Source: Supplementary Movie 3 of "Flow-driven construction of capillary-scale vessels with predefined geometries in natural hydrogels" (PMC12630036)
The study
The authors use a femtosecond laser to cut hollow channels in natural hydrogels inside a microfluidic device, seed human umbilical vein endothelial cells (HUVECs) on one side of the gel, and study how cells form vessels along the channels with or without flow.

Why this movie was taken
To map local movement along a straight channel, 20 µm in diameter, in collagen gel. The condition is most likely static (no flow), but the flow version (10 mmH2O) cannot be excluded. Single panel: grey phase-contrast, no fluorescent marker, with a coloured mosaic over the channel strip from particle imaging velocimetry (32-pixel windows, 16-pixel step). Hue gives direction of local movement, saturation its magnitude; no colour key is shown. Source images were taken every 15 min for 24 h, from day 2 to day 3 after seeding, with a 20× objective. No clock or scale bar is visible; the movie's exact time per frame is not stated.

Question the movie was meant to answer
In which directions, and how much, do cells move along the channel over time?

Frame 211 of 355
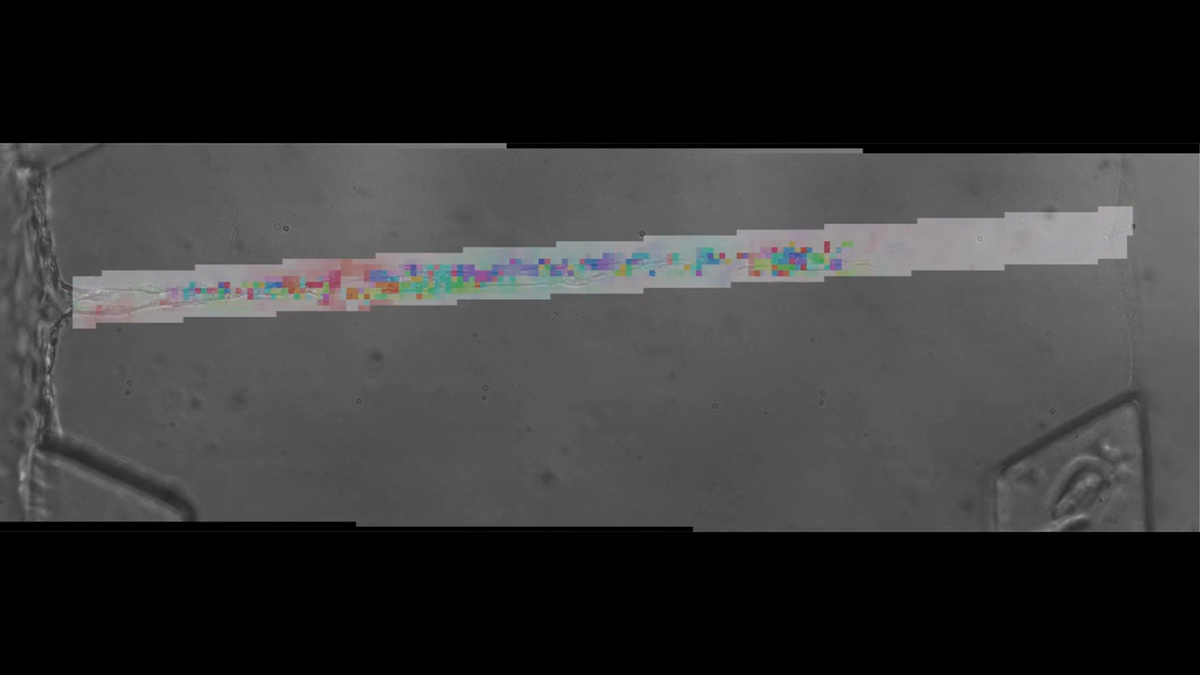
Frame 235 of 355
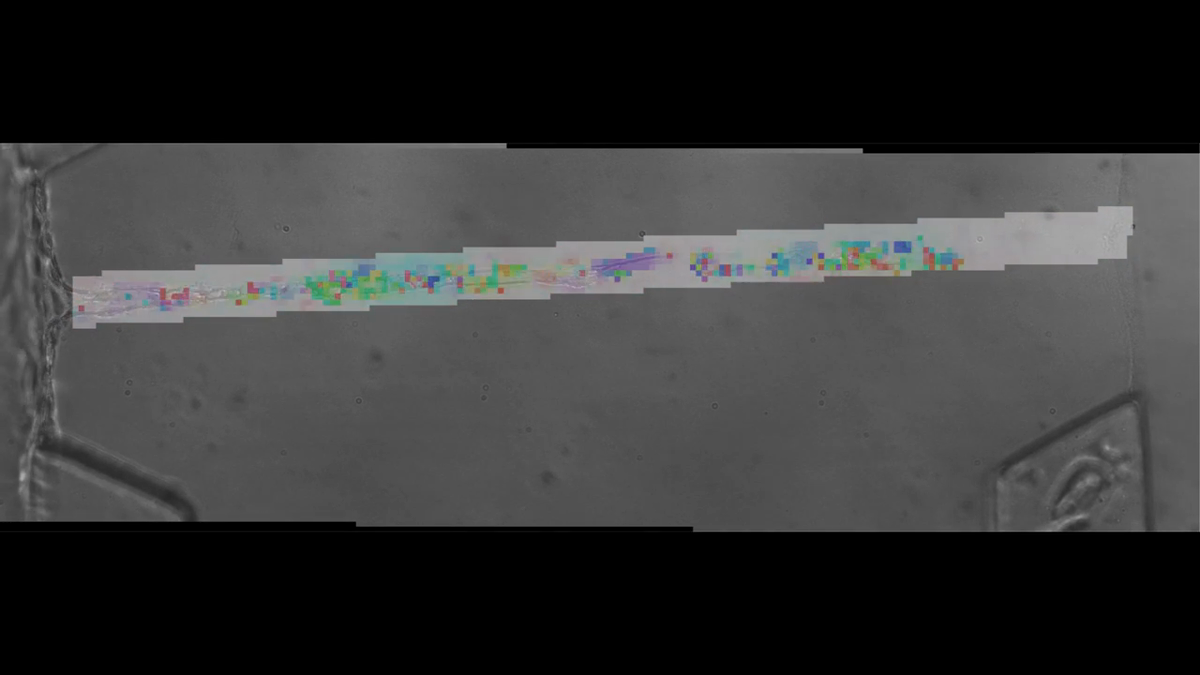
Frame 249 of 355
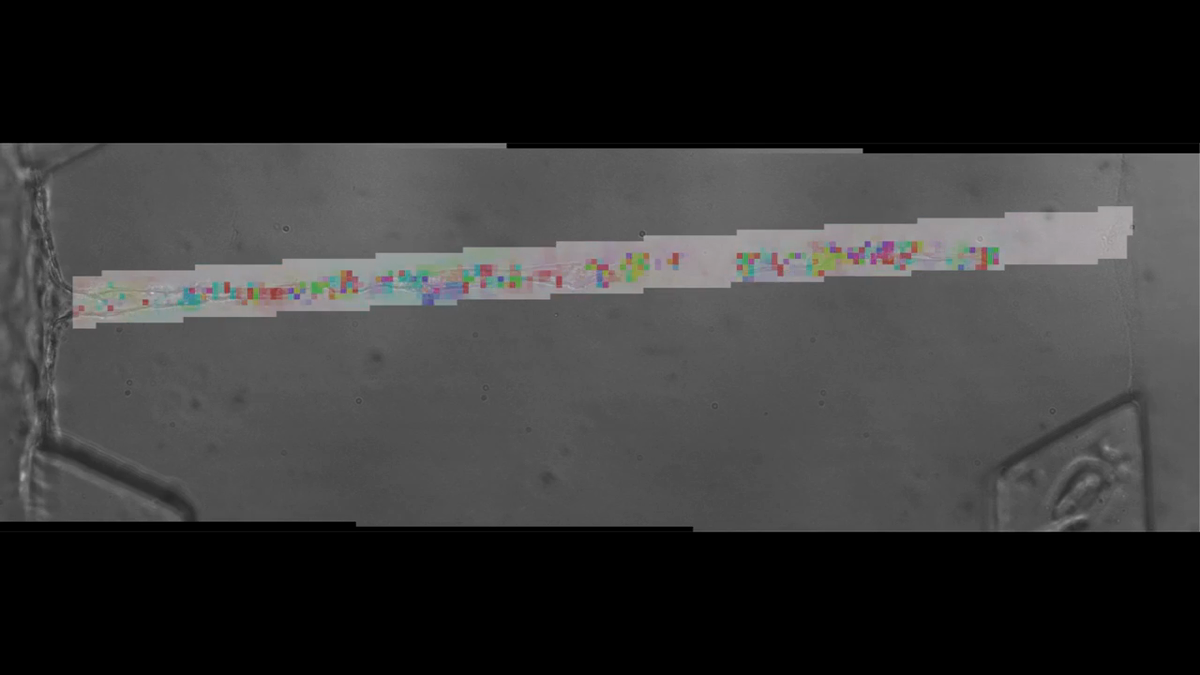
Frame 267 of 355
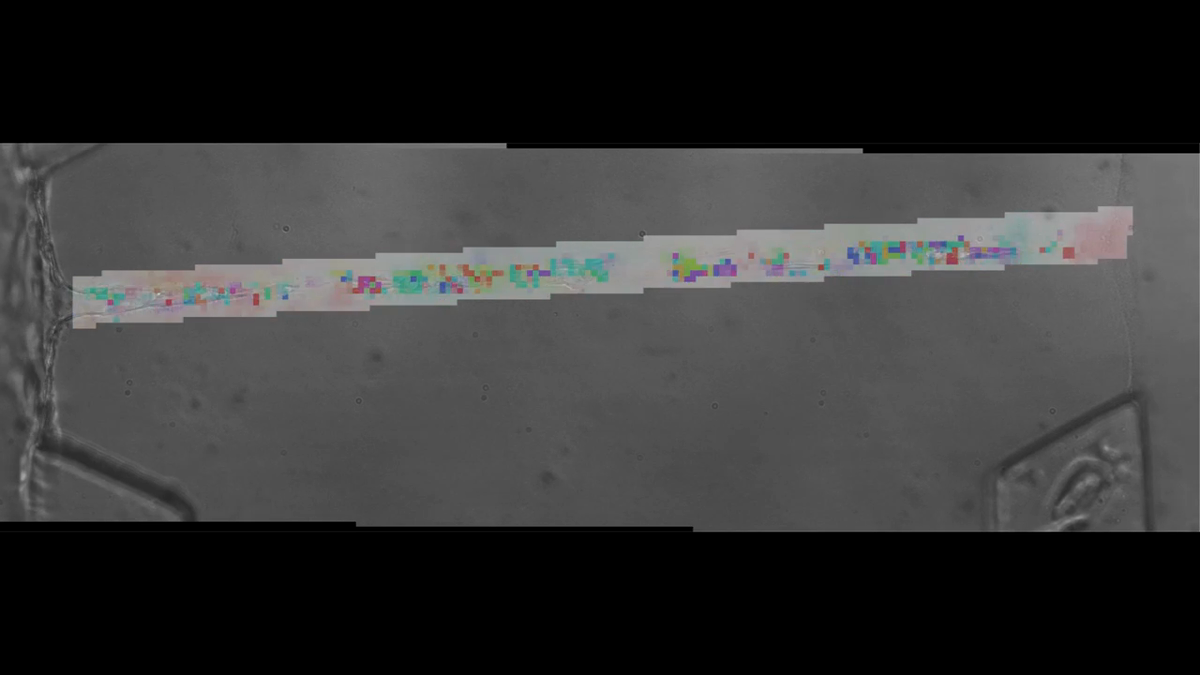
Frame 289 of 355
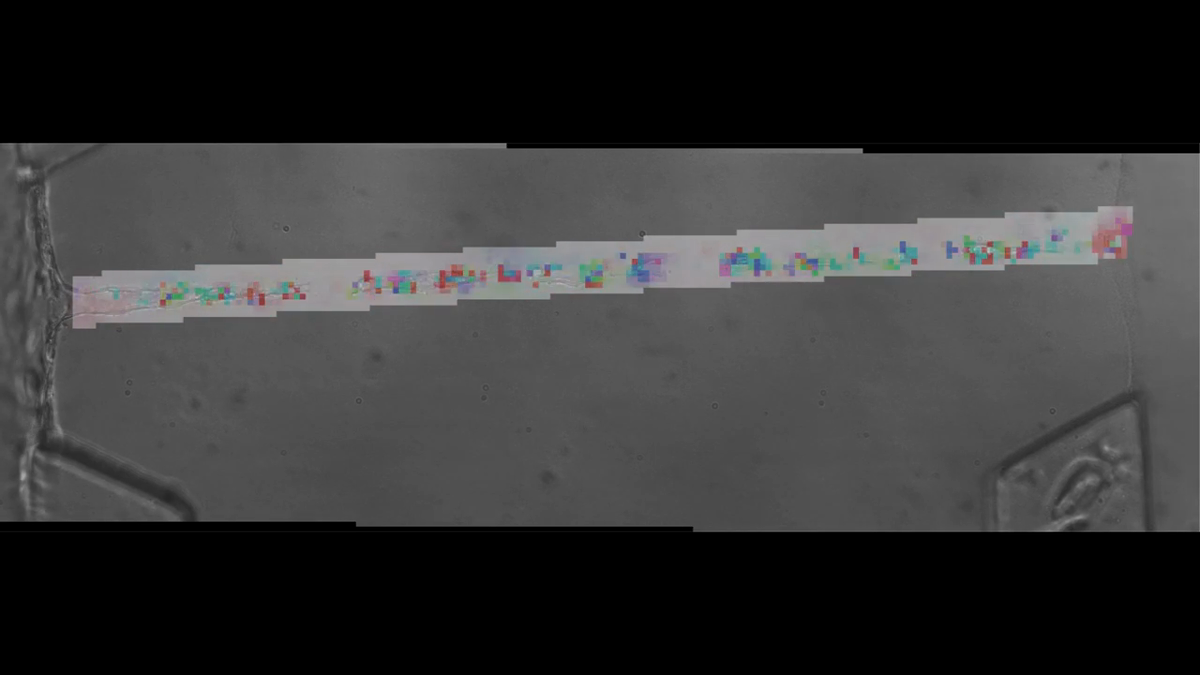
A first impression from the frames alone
The leading cells keep migrating after losing visible contact with the strand. Seen: the long process from the mid-strand cell shortens, the rear of the leading group rounds into a hooked tail and moves tipward, and a bare stretch opens between them. The leader's body goes on from about 75% to 85% without slowing. Established (cited in the notes): in aortic-explant sprouts, continued advance needs a supply of cells. Inference: a ready-made channel may let leaders work as autonomous migrants, so the channel fills by separate cells that would have to rejoin to make a vessel. A very thin or out-of-focus thread is not excluded.

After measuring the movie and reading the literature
Front vessel cells break off and keep crawling
In one still (no-flow) 20-micrometre tunnel in collagen, a small front group of human vessel-lining cells visibly separates from the cells behind and keeps crawling for hours, which the source paper already reports as fragmentation of the vessel without flow.

First, what cannot be tested: whether a hidden thread joins the groups, why the contact failed, and whether the leaders need the strand. These need a membrane label, junction imaging or laser cutting. There is one event, in one static channel.

The reader saw leading endothelial cells lose visible contact with the strand and go on. That is real. The mosaic covers the cells, but the paper supplies the same channel without overlay (mmc10). There a faint, flattened rear cell bridges the two groups until about frame 260. At frames 265-269 it lifts its rear, forms a hooked tail and moves tipward, leaving a bare stretch of at least about 23 um by frame 289. The clear break is thus later than the start of the reader's window.

The leader moved at 15 um/h in the six steps before the break (18.6 over a longer window) and at 20, then 18 um/h for about 3.5 h after it. Earlier it had ranged from 12 to 27. 'Without slowing' therefore holds for that period, and a speed-up is not shown. But the leader was not alone: companions followed it until a gap opened directly behind it at frames 319-327, after which it ran at 11 um/h. That slowing also coincides with nearing the exit. So a small group kept its speed; a lone autonomous migrant is not shown.

The single flow recording also shows short gaps near its tip. The largest lies at frames 222-258, about 3 h if steps are 15 min, with a fine thread visible at times, and then closes. The paper calls flow elongation free of disruptions. Separation is not unique to the static recording; what differs between these two recordings is how long it lasts.

The source paper already reports the main finding. Static strands thin, split, leave an isolated leading group and fragment, as marked in Fig. 5A, with one cell tracked out of the channel in Fig. 5C. It links this to disrupted PECAM-1 and raised vimentin in Fig. 6 and suggests an endothelial-to-mesenchymal change. Fig. 4's image and mmc2-mmc9 were not opened.

What remains is a comparison: aortic branches cut off from their source stop extending, whereas this group continued. Rupture and onward migration are known for cancer cells in microchannels. A second strand cell also entered the gap and became isolated, which fits serial departure rather than one special leader. The result is an ordinary, already reported one.

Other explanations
(1) A thin membrane thread still joins the groups. A faint bridge existed to frame 260, and in the flow movie a dark thread is visible in an otherwise dark gap. After frame 269 none is seen, but a sub-resolution or out-of-focus thread is not excluded; the decisive test (3D membrane label) cannot be run. 15-20%.
(2) Focus or overlay artefact: the overlay hides cells, but the unmasked movie shows the gap. 3%.
(3) The break released a pulled leader (15 to 20 um/h). The change vanishes with a longer window (18.6 before) and is smaller than earlier swings (12 to 27). 10%.
(4) Loss of companions or supply slows the leader late (18 to 11 um/h). Coincides with both the leader's own separation and the channel end; not separable, 30%.

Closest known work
PMC12630036 (source, opened): same recording, event and reading; lacks only the speed comparison.
PMC6594931 (opened in passages): aortic branches deprived of their basal sheet stop elongating and cells shuttle to and fro; elongation needs cell supply. Differs: uncut matrix, experimental removal, whole branch; here a spontaneous break in a pre-cut channel. This is the source of the reader's 'supply' argument.
PMC12410839 (opened in passages): cancer cells break off a strand in microchannels, mostly singly; detaching cells about 20 um/h faster than those left behind. Differs: cancer cells, serum gradient, modelling.
PMC4776176 (searched for detachment words, no match; abstract read): endothelial leaders connect to followers by peripheral actin cables and discontinuous junctions.
PMC3655287 (abstract only): disconnected vascular islands in adult networks.
Left as new: only the speed comparison in one event.

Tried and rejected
First leader track jumped between body and front process (frames 172-214); replaced by a Viterbi track. A background-subtracted gap detector reported no gap at any step, including those where one is plainly visible; it failed its positive control, so its null is not counted. A texture control band 34 px off axis was contaminated by the frame border. The first kymograph used a less exact axis. Expecting flow to be free of gaps failed: short gaps occur. The release speed-up was dropped because it depends on the window.

